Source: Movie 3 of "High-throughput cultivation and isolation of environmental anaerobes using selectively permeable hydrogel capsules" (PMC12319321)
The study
The authors test hydrogel capsules as tiny culture vessels for anaerobic microbes. Each capsule has a liquid core and a thin solid shell that keeps cells in but lets small molecules through. Cells are diluted so that most occupied capsules should start with a single cell, and the capsules are then incubated in medium without oxygen.

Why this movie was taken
It is one of a set of short live recordings of known strains in capsules. The text links this one to Escherichia coli (strain TB205, a facultative anaerobe and fermenter), kept in LB medium at 37 °C. A matching still in the paper is from 18 h of incubation; the time for this movie is not stated. It is a single greyscale microscope view of one capsule, the large circle, with no fluorescent colour shown. The printed clock runs from 0.35 s to 5.26 s over 22 frames, about 0.23 s apart. Scale bar 10 µm.

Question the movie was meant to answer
How are the bacteria arranged inside the capsule, and what, if anything, do they do over a few seconds?

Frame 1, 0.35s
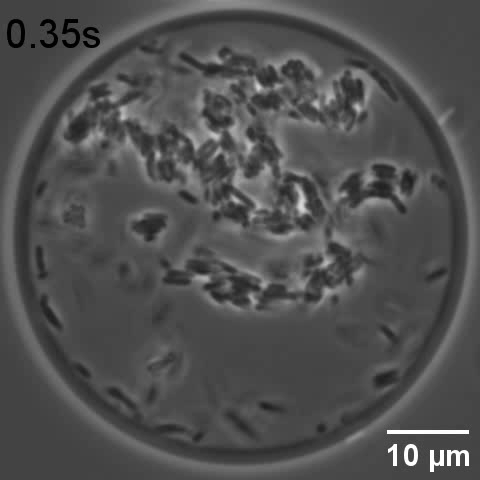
E. coli here lives as a confined population: the thin hydrogel shell keeps the rods in the liquid core while nutrients and fermentation products, such as acetate, formate and ethanol, can diffuse through. Without oxygen, the cells can grow on LB by fermenting what sugar is available or by respiring other electron acceptors. Probably a hundred or more rods are visible in a space about 50 µm across, so if this capsule began with one cell, as the dilution intended, they are its descendants after at least six or seven rounds of division.

The cells show two arrangements. Most sit in loose, branching clusters, with many rods packed side by side and open liquid between the strands. Others are single or in pairs, several lying along the inside of the shell, and blurred cells show that the population extends in depth. Side-by-side packing could reflect adhesins such as antigen 43, the main adhesin in clumping of laboratory E. coli at 37 °C (PMC5056481), depletion attraction if polymer is dissolved in the core, or daughters that stayed together; this unlabelled frame cannot separate them.

Five seconds is too short to follow growth and division, but long enough to test motility. E. coli commonly swims at 20–30 µm/s, so a swimmer could cross the capsule in a few seconds, whereas non-swimming cells would only jiggle or drift. One frame cannot yet show which cells move.

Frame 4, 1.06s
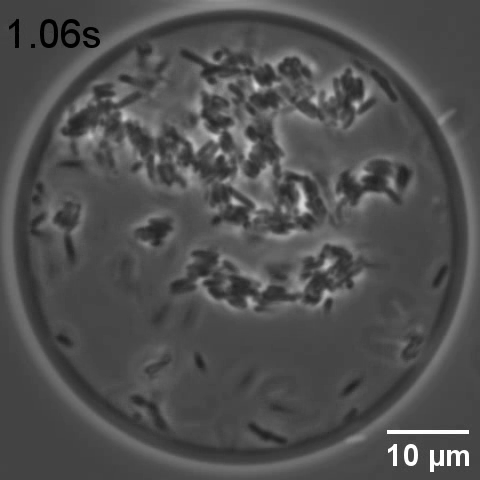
Some of the free E. coli are swimming, while the clustered cells stay together. Near the shell, one rod moves along its own long axis by roughly 3–4 µm in 0.7 s, about 5 µm/s, several times what Brownian motion would usually give a rod this size. Other free cells shift in different directions while the main network holds its place, so a shared flow is unlikely.

Flagella are too thin to see here, but they are the probable engine. In anaerobic E. coli, the proton gradient driving them can be maintained by ATP synthase running in reverse or by anaerobic respiration. This speed is below the 20–30 µm/s I quoted, perhaps because of low energy or drag near the shell; motion in depth also goes unmeasured.

The clusters shift and tilt slightly, and the lower one bends at its end, suggesting flexible cohesion. One rod approaches a small cluster and appears to touch it; binding cannot yet be judged.

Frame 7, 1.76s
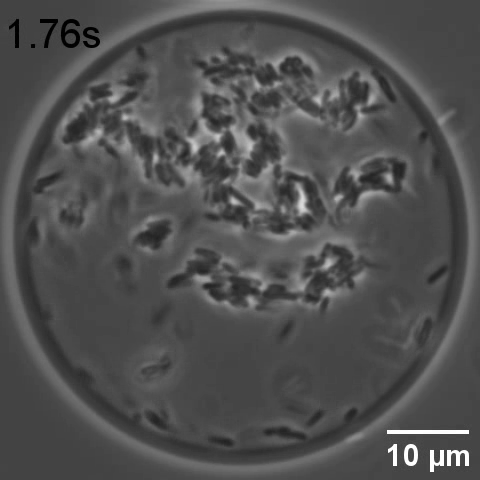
Motile E. coli keep moving through the liquid and reaching the shell, while the clustered cells stay packed. One rod travels about 6 µm along its long axis in 0.7 s, roughly 8 to 9 µm/s, in a steady run toward the wall. Another turns as it reaches the shell and almost stops there, and an end-to-end pair slides along the wall at about 3 µm/s in the opposite direction to the first rod. Opposed, individual paths again argue for self-propulsion rather than a common flow. In other work, swimming bacteria linger at surfaces through collisions and hydrodynamic drag, which probably explains the rods lining the wall here.

The rod that touched the small cluster disappears within half a second, probably by swimming or tilting out of focus, so lasting attachment is not supported. The right-hand cluster tilts without coming apart, and the main network barely changes, so its bonds or packing withstand Brownian jostling and nearby swimmers on this timescale.

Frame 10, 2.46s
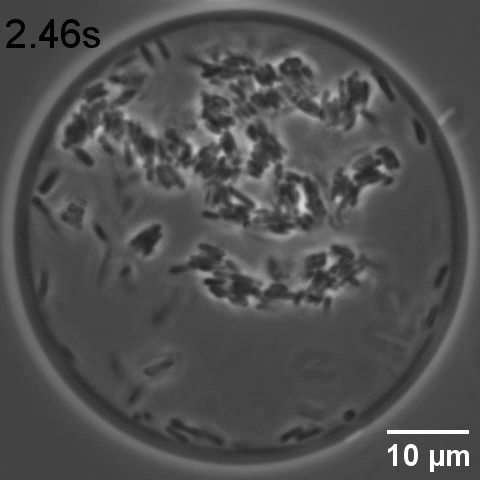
Swimming E. coli are now moving through the third dimension of the core and reaching the clusters, which keep their overall layout. Below the network's left arm, several rods absent from focus at 1.76 s sharpen within half a second. One then advances roughly 1.5–2 µm in 0.23 s, about 7 µm/s, while another stops at or near the network's edge; a resting place there would need longer contact to establish. Elsewhere, a rod heads for the lower cluster at about 8–10 µm/s and reaches its lower edge by 2.23 s. At 2.46 s a short, dark body fills a gap there that was open before, so the rod has probably lodged and tilted on end rather than passed beneath.

Along the shell, one rod swings closer to parallel with the wall and another turns from nearly end-on to side-on. In other work, steric contact and hydrodynamic torque align swimmers with surfaces, probably the same here.

The small clusters rotate, and the right-hand one flexes at its end without shedding a visible cell, which supports flexible cohesion. Thermal motion or swimmers pushing on it could drive this. Neighbouring free rods also meet along the wall, but proximity alone does not show adhesion.

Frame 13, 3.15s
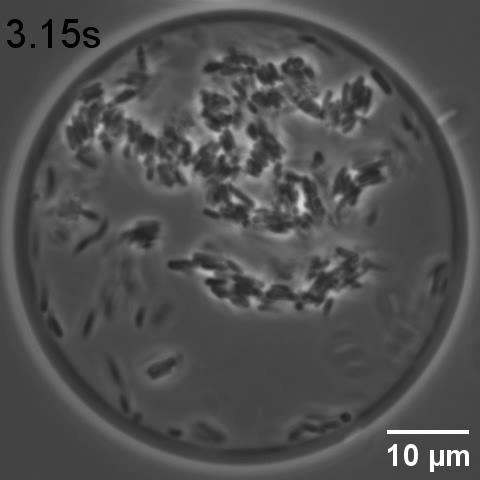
A clustered E. coli leaves its group and swims away, so membership of a cluster is not fixed. The rod at the lower end of the right-hand cluster, attached since the first frame, swings out at 2.70 s; by 2.91 s its place is empty and a free rod lies about 2 µm away, travelling at roughly 10 µm/s through 3.15 s. It was probably a flagellated cell pulling loose, though a passing swimmer while the end rod tilted away cannot be fully excluded. The rest of that cluster holds.

Other contacts last. The rod that stopped at the network's left arm is still there, now beside a second rod, and the body lodged in the lower cluster's edge remains end-on.

Free cells make longer runs. Left of the clusters, one rod swims about 8 µm in 0.7 s, roughly 10–12 µm/s; the earlier, slower values were therefore not an upper limit. Nearby, a kinked cell or pair about 6 µm long swims at roughly 9–10 µm/s, most likely two daughters not yet separated, or two rods in end contact. Along the left wall, two rods slide toward each other at about 5 and 3 µm/s, again inconsistent with one-way flow.

A paired body in the lower core barely moves. The faint small cluster near the left wall loses focus, so it has probably tilted or sunk; the frames cannot exclude breakup.

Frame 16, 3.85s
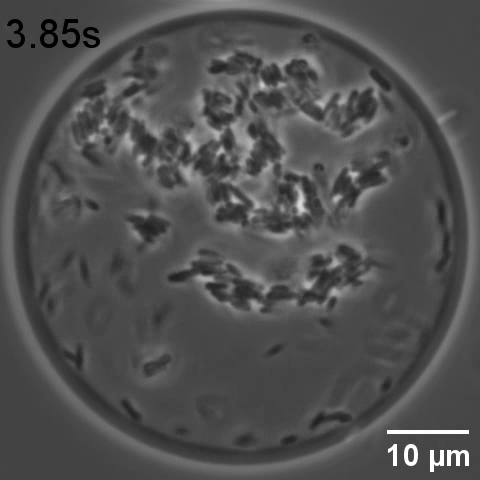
A swimming pair of E. coli comes apart, while the clusters flex but hold. The kinked body left of the clusters straightens and then splits into two rods with liquid between them by 3.62 s. The leading rod ran at about 10–12 µm/s and the trailing one at about 8 µm/s, so this was two cells. Unequal flagellar thrust probably pulled apart end-to-end neighbours, or daughters whose shared wall was already nearly cut.

The compact cluster beside them turns and splays a rod outward but stays together. The fainter group near the left wall is still blurred, so whether it broke up remains open. The lower cluster's end rod swings by 1–2 µm yet stays attached, like a hinge.

At the lower cluster's edge, the body lodged since about 2.3 s stays put. A second rod appears in contact with it at 3.38 s and draws 2–3 µm away by 3.85 s; it may have left the cluster or risen from another depth. A third comes into focus a few micrometres off and swims away at roughly 12 µm/s, so it need not have belonged to the cluster. Two rods now lie nearly end to end along the right-hand shell, consistent with swimmers being aligned by the wall.

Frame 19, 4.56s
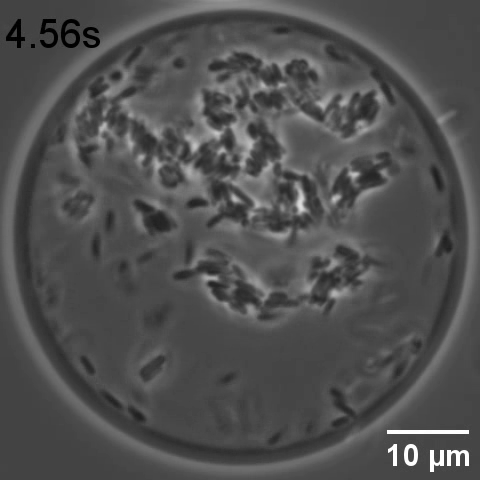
Free E. coli keep swimming past and up to the clusters, which still hold together but bend at their joints. At the main network's lower-left tip, one rod swings out between 4.09 and 4.32 s and then pivots about its inner end by some 30–40° by 4.56 s while staying in contact, so hinge-like links occur in the large network too. The rod lodged in the lower cluster's edge tips over and has left that spot by 4.56 s, after about two seconds: a real but temporary stay.

Left of the network, two parallel rods pass within about 2 µm of each other in opposite directions, at roughly 7 and 5 µm/s, so each is probably driven by its own flagella. Another rod emerges beside the small cluster and reaches the network's edge at about 8 µm/s; whether it stays is unknown. The rod that left the lower cluster's vicinity continues nearly straight at about 9 µm/s and blurs, probably leaving the focal depth.

The two rods end to end along the shell part: one slides away at about 6 µm/s while the other stays, so wall alignment did not mean attachment.

The paired body in the lower core turns 10–15° with little travel, as Brownian rotation could produce. Near the left wall, the group that had blurred sharpens again as a compact body, so it had probably moved in depth rather than broken up.

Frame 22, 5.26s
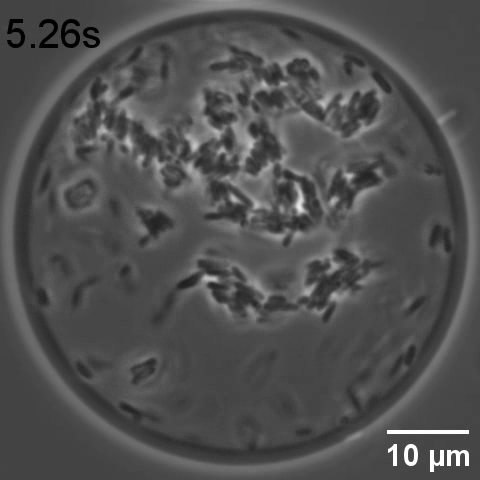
Swimming E. coli keep visiting the clusters, and their contacts differ in length. The rod that had just reached the network's edge pauses for about a quarter of a second, turns nearly end-on and is gone by 5.26 s, so its attachment was not stable. By contrast, a rod still lies at the left arm, where one stopped at about 2.46 s; nearly three seconds of contact suggests holding, although focus changes prevent certainty that it is the same cell. Of the two passing rods, one continues toward the lower shell at roughly 7–11 µm/s while the other slows and blurs.

The non-swimming groups still tilt and flex. The rod at the network's lower-left tip pivots further and stays joined. The lower cluster's end rod swings by about 20° on its hinge, and a blurred rod nears its tip, too late to judge binding. The compact group near the left wall drifts 1–2 µm and turns ring-like, probably by defocus.

Along the right wall, two overlapping rods open into a side-by-side pair. Across the shell, cells arrive and leave, without shown accumulation.

Over five seconds, then, cohesive but flexible clusters coexist with free swimmers, and at least one rod appeared to pass from cluster to liquid. The basis of that cohesion remains unresolved.

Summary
The capsule's shell confines E. coli to a small liquid volume, where cohesive clusters of packed rods share space with free cells, many of them swimming. Dissolved nutrients and fermentation products can probably cross the shell, so the cells can live without oxygen, though metabolism is not visible here. From 0.35 to 5.26 s the main network keeps its layout, while the right-hand cluster tilts by 1.76 s and the lower cluster's end rod swings like a hinge through to the end. Free rods that can be followed mostly travel along their own axes at about 5 to 12 µm/s, often in opposing directions, so flagella, not a shared flow, probably drive them. Swimmers reach the shell and align with it, but some leave again. Between 2.70 and 2.91 s, the end rod of the right-hand cluster appears to detach and swim off at about 10 µm/s. By 3.62 s a swimming pair, joined at 3.15 s, has separated into two rods. Visits to clusters last from a quarter of a second to about two seconds, as at the lower cluster's edge from about 2.3 to 4.3 s; at the network's left arm, a rod is still present at the end, nearly three seconds after one stopped there. Permanent attachment, growth and new division are not shown.

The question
The movie answers this partly. Arrangement in the focal plane is clear in every frame: most cells form loose, branching clusters of side-by-side rods, with single cells and pairs in the liquid and along the shell. The short-term behaviour is also clear. Comparing 0.35, 1.76, 3.15 and 5.26 s shows free cells changing places while the network persists and its smaller groups tilt and flex. The departure from the right-hand cluster lies between 2.46 and 3.15 s, and the split of the swimming pair between 3.15 and 3.85 s. The movie does not show the full arrangement in depth, what holds clusters together, how often cells join or leave over longer times, or whether all cells descend from one founder.

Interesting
First, clustered and swimming cells coexist, and at least one clustered rod seems able to swim once free. In other E. coli, clumping needs both antigen 43, which switches on and off within a clone, and swimming that brings cells together (PMC5056481). Here, clustered cells may therefore include trapped swimmers rather than a separate non-motile type. Coexistence is certain; the cause is unknown. Flagellar and antigen 43 reporters, with agn43 and fliC deletions, would test this.

Second, the measured swimmers are slower than the commonly quoted 20–30 µm/s. Low proton motive force or wall drag could explain this, but a faster cell would move about 6 µm between frames and be hard to follow; unmeasured depth motion and few tracks add to the doubt, so my confidence is low. Faster three-dimensional tracking in capsules and open medium, with added glucose or nitrate, would separate energy limits from confinement.

Third, the clusters, including a tip of the main network, bend at joints, and such a joint probably gave way when the end rod left. This suggests weak or flexible links, such as polymer, adhesins or depletion attraction. I am confident of the bending but not the link. Adding DNase or proteinase small enough to cross the shell, or varying dissolved core polymer, would help identify it.

